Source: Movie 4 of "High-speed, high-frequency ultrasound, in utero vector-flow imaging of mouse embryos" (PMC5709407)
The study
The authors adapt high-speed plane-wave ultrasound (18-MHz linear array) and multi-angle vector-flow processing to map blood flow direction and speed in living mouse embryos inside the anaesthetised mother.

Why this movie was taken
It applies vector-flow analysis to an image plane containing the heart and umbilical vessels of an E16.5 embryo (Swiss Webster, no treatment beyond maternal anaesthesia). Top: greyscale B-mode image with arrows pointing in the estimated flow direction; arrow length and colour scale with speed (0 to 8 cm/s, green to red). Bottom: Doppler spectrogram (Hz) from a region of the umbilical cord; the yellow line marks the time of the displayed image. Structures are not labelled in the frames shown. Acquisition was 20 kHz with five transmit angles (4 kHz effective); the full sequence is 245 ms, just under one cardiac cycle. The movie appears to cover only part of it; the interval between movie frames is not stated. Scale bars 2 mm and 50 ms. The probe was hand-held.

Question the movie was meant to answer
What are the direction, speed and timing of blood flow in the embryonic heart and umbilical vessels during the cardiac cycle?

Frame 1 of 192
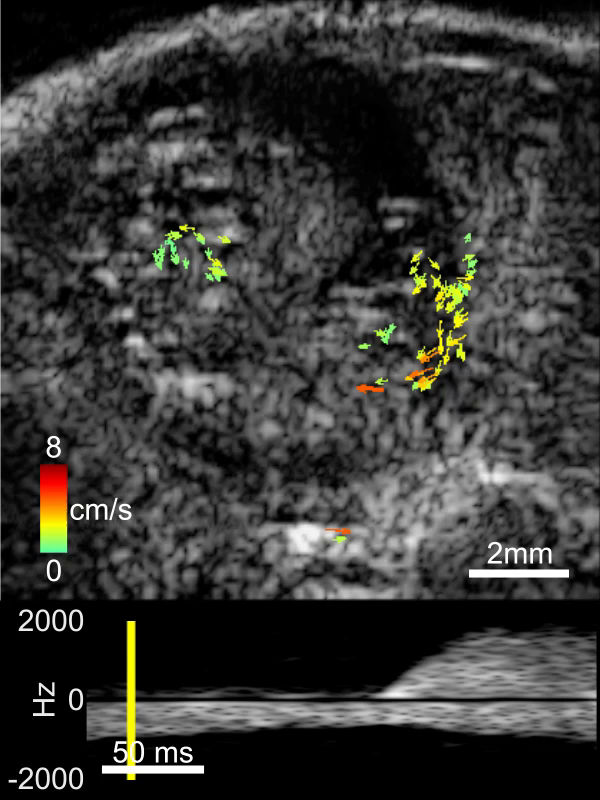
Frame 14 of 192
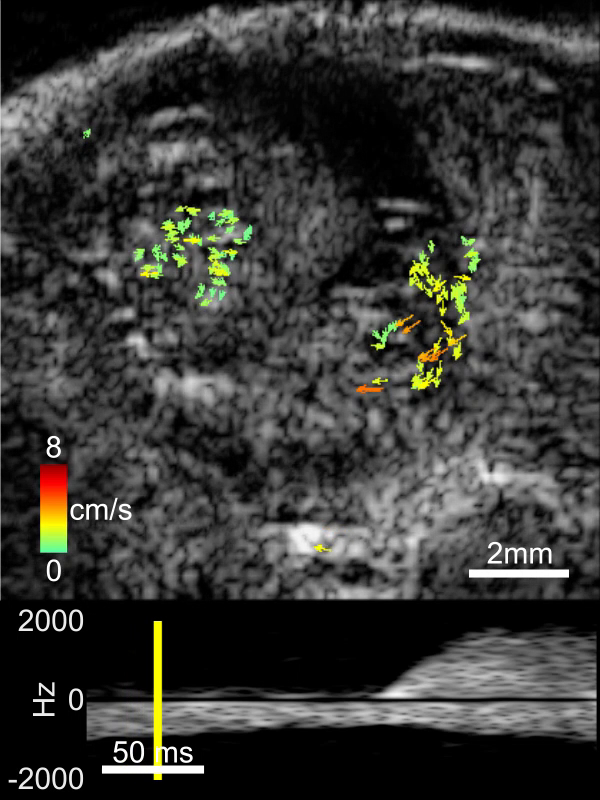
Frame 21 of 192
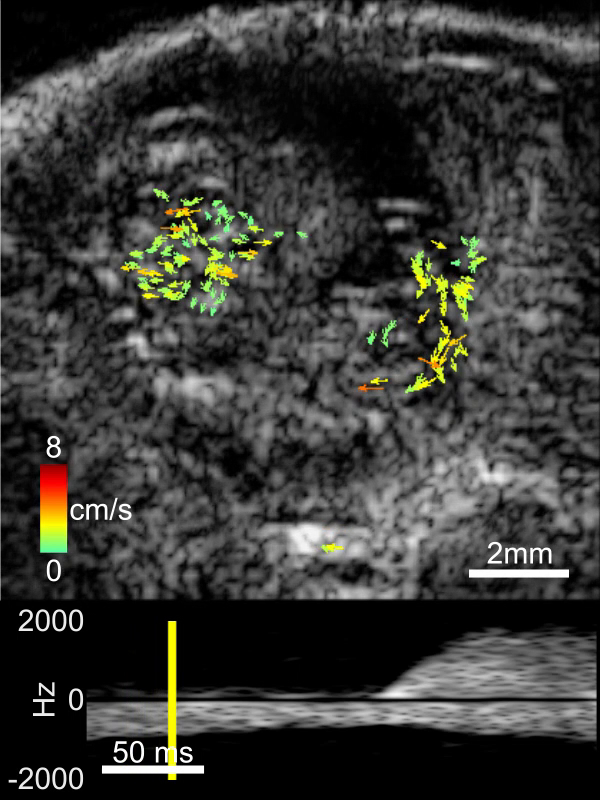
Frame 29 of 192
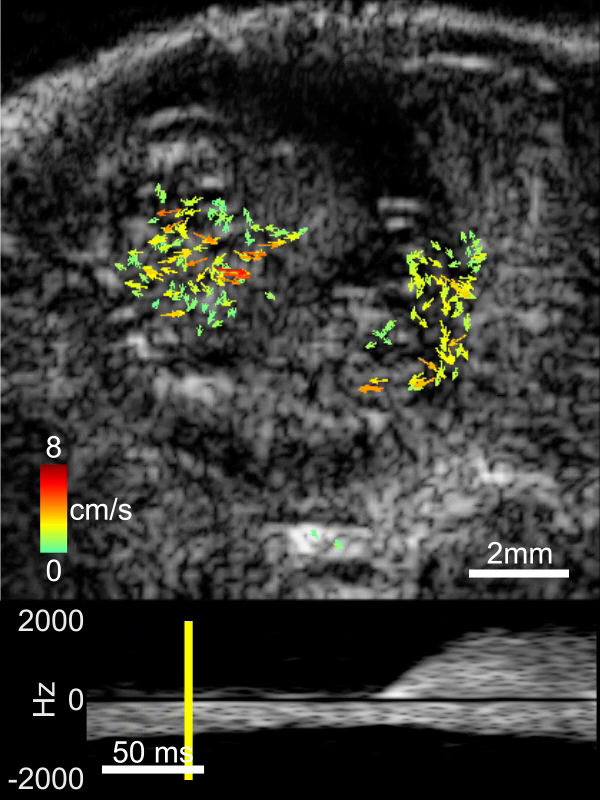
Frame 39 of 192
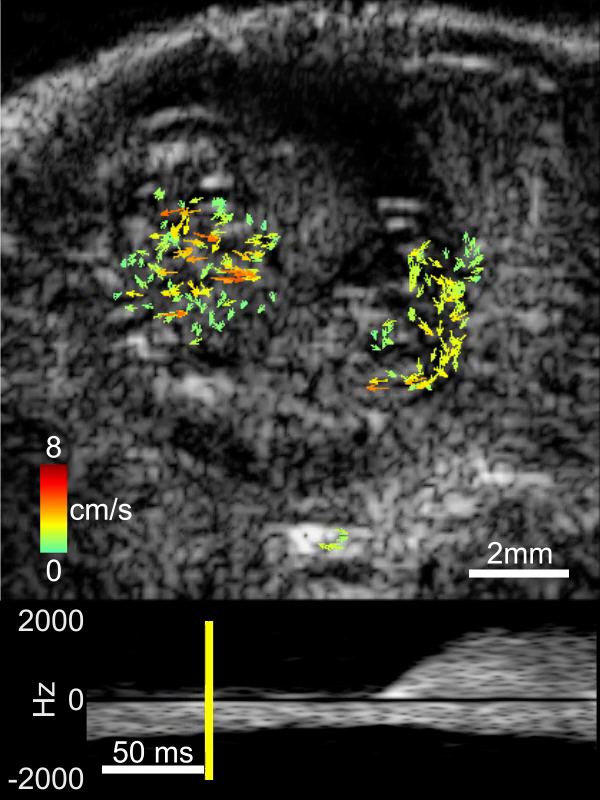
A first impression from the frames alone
The arterial pulse must collapse abruptly, or the beat is much longer than the 245 ms record. Frames: arterial flow is nearly absent from the start of the trace, about 20 ms before frame 1, until the upstroke near 117-123, so for about 140 ms. At the end of the trace it is still near 90% of its peak. The whole fall from near-peak to near-zero therefore lies outside the record. Inference: if 245 ms is 'just under' one cycle, the fall must be far quicker than the roughly 55 ms rise. If the fall is no quicker than the rise, the cycle would be about 300 ms or more, below about 200 beats/min. Both options are informative: a sudden loss of arterial forward flow, or a slow anaesthetised heart whose long diastole alone could explain the absent end-diastolic flow.

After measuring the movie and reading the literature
Cord pulse record misses the falling half
One quarter-second recording catches the artery's pulse switching on in a mouse embryo's umbilical cord but not off again, most simply because the heartbeat is longer than the recording, and slow beats are ordinary in anaesthetised mouse embryos.

The deciding test cannot be run: no record of consecutive beats exists for this cord site, so its cycle length is unmeasured. What follows concerns one acquisition, with one upstroke and no downstroke.

The observation is real. The arterial side of the trace is nearly empty at the start and still fast at the end. High positive frequencies are absent until about 160 ms; the envelope rises from 10% to 90% in 45-55 ms and remains at 84-89% of peak at 235-245 ms, or 77% at the strictest threshold. The analysis window is only 16 ms. Movie 3 is the same acquisition, not a repeat.

The reader's either/or holds if beats are regular. Strictly, the cycle must exceed about 250 ms. Adding a fall of 45-110 ms gives 295-360 ms, about 165-205 beats per minute, but that is inference. The only independent sequence favours an ordinary fall: its one complete liver pulse rises in 22-33 ms and falls in 95-111 ms. Fig. 3c, which extends beyond the movie, shows two similar negative spikes about 480 ms apart. If they mark successive beats, that heart ran near 125 beats per minute. An isoflurane series reports 125 rising to 219 between 12.5 and 17.5 days, and the source itself quotes 200-250. A slow beat would be unremarkable.

Several results go against this reading. The authors call 245 ms 'just under one cardiac cycle'. Heart-region flow, read with published phase fractions, predicts a cycle near 200 ms, which regular beats cannot satisfy here; the marker may be poor or the rhythm uneven. The liver gate is not the umbilical artery, and companion cord colour is mixed: the whole cord falls more slowly than it rises, but one segment falls about as fast. Collapse and irregular rhythm therefore remain minority possibilities.

A 400-Hz clutter filter is stated, and a red strip elsewhere in the cord persists during the quiet phase, so low diastolic flow is shown for this gate only. Anaesthetic slowing is untested.

The paper plots the truncated trace in Figs 5 and 6 without drawing the inference. The nearest other paper opened, PMC3951091, covers slow fetal heart rates but not umbilical flow. What remains new is small: this one record probably covers less of the beat than its description suggests.

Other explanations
1) Abrupt collapse, cycle near 250 ms (about 10%). For: authors' wording; heart-phase timing; companion proximal cord colour ends in 17-50 ms. Against: little decline by the end of the record; gradual liver fall. Not excluded: no downstroke recorded.
2) Irregular rhythm, so the opening low phase and the upstroke belong to unequal beats (about 8%). For: heart timing fits no regular cycle by published fractions. Against: no direct evidence; untestable in 245 ms.
3) Gate or filter effect (about 10%). For: stated 400-Hz clutter cut-off, free-hand probe, persistent red strip. Against: venous signal displayed close to zero; tissue motion stated as <<0.1 cm/s; the artery segment beside the vein turns on with the spectrogram. Affects depth of the low phase, not the missing downstroke.
4) Aliasing (small): envelope below 2000 Hz, no wrapped band seen.

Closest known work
PMC5709407 (source, opened): same trace, 200-250 bpm quoted, another sequence with about one beat in 515 ms; no cycle-length inference. PMC3951091 (nearest other paper, passages opened): in utero echocardiography under isoflurane, 125 +/- 9.5 bpm at 12.5 days to 219 +/- 8.3 at 17.5 days (about 480 to 274 ms). Same: slow fetal mouse hearts. Differs: intracardiac Doppler, no umbilical artery, other anaesthetic. Left as new: only the remark that this one record lacks a downstroke, so 'just under one cycle' may be loose. Searches 22-24, 26-29, 31-33 gave no other mouse umbilical-artery waveform paper; other hits were not opened.

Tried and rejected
Wrong zero row: replaced by a check. Linear extrapolation of the plateau: a downstroke need not be linear. Venous trace as clock: about -1000 Hz at start, about -600 mid-record, about -1025 at end; fits an unrecorded venous maximum but fixes no period. Heart arrows as clock: give about 200 ms by published fractions, impossible for regular beats. Companion cord colour as the main evidence for a slow fall: withdrawn, because durations vary with region and threshold. My earlier statement that only one pulse occurs in 515 ms is kept for the liver upstroke, with the Fig. 3c spike interval added. Movie 1 times use Movie 2's calibration; Movie 1's own trace spans a similar duration (230 px at about 45 px per 100 ms). Absence of diastolic flow in the whole cord: not claimed.

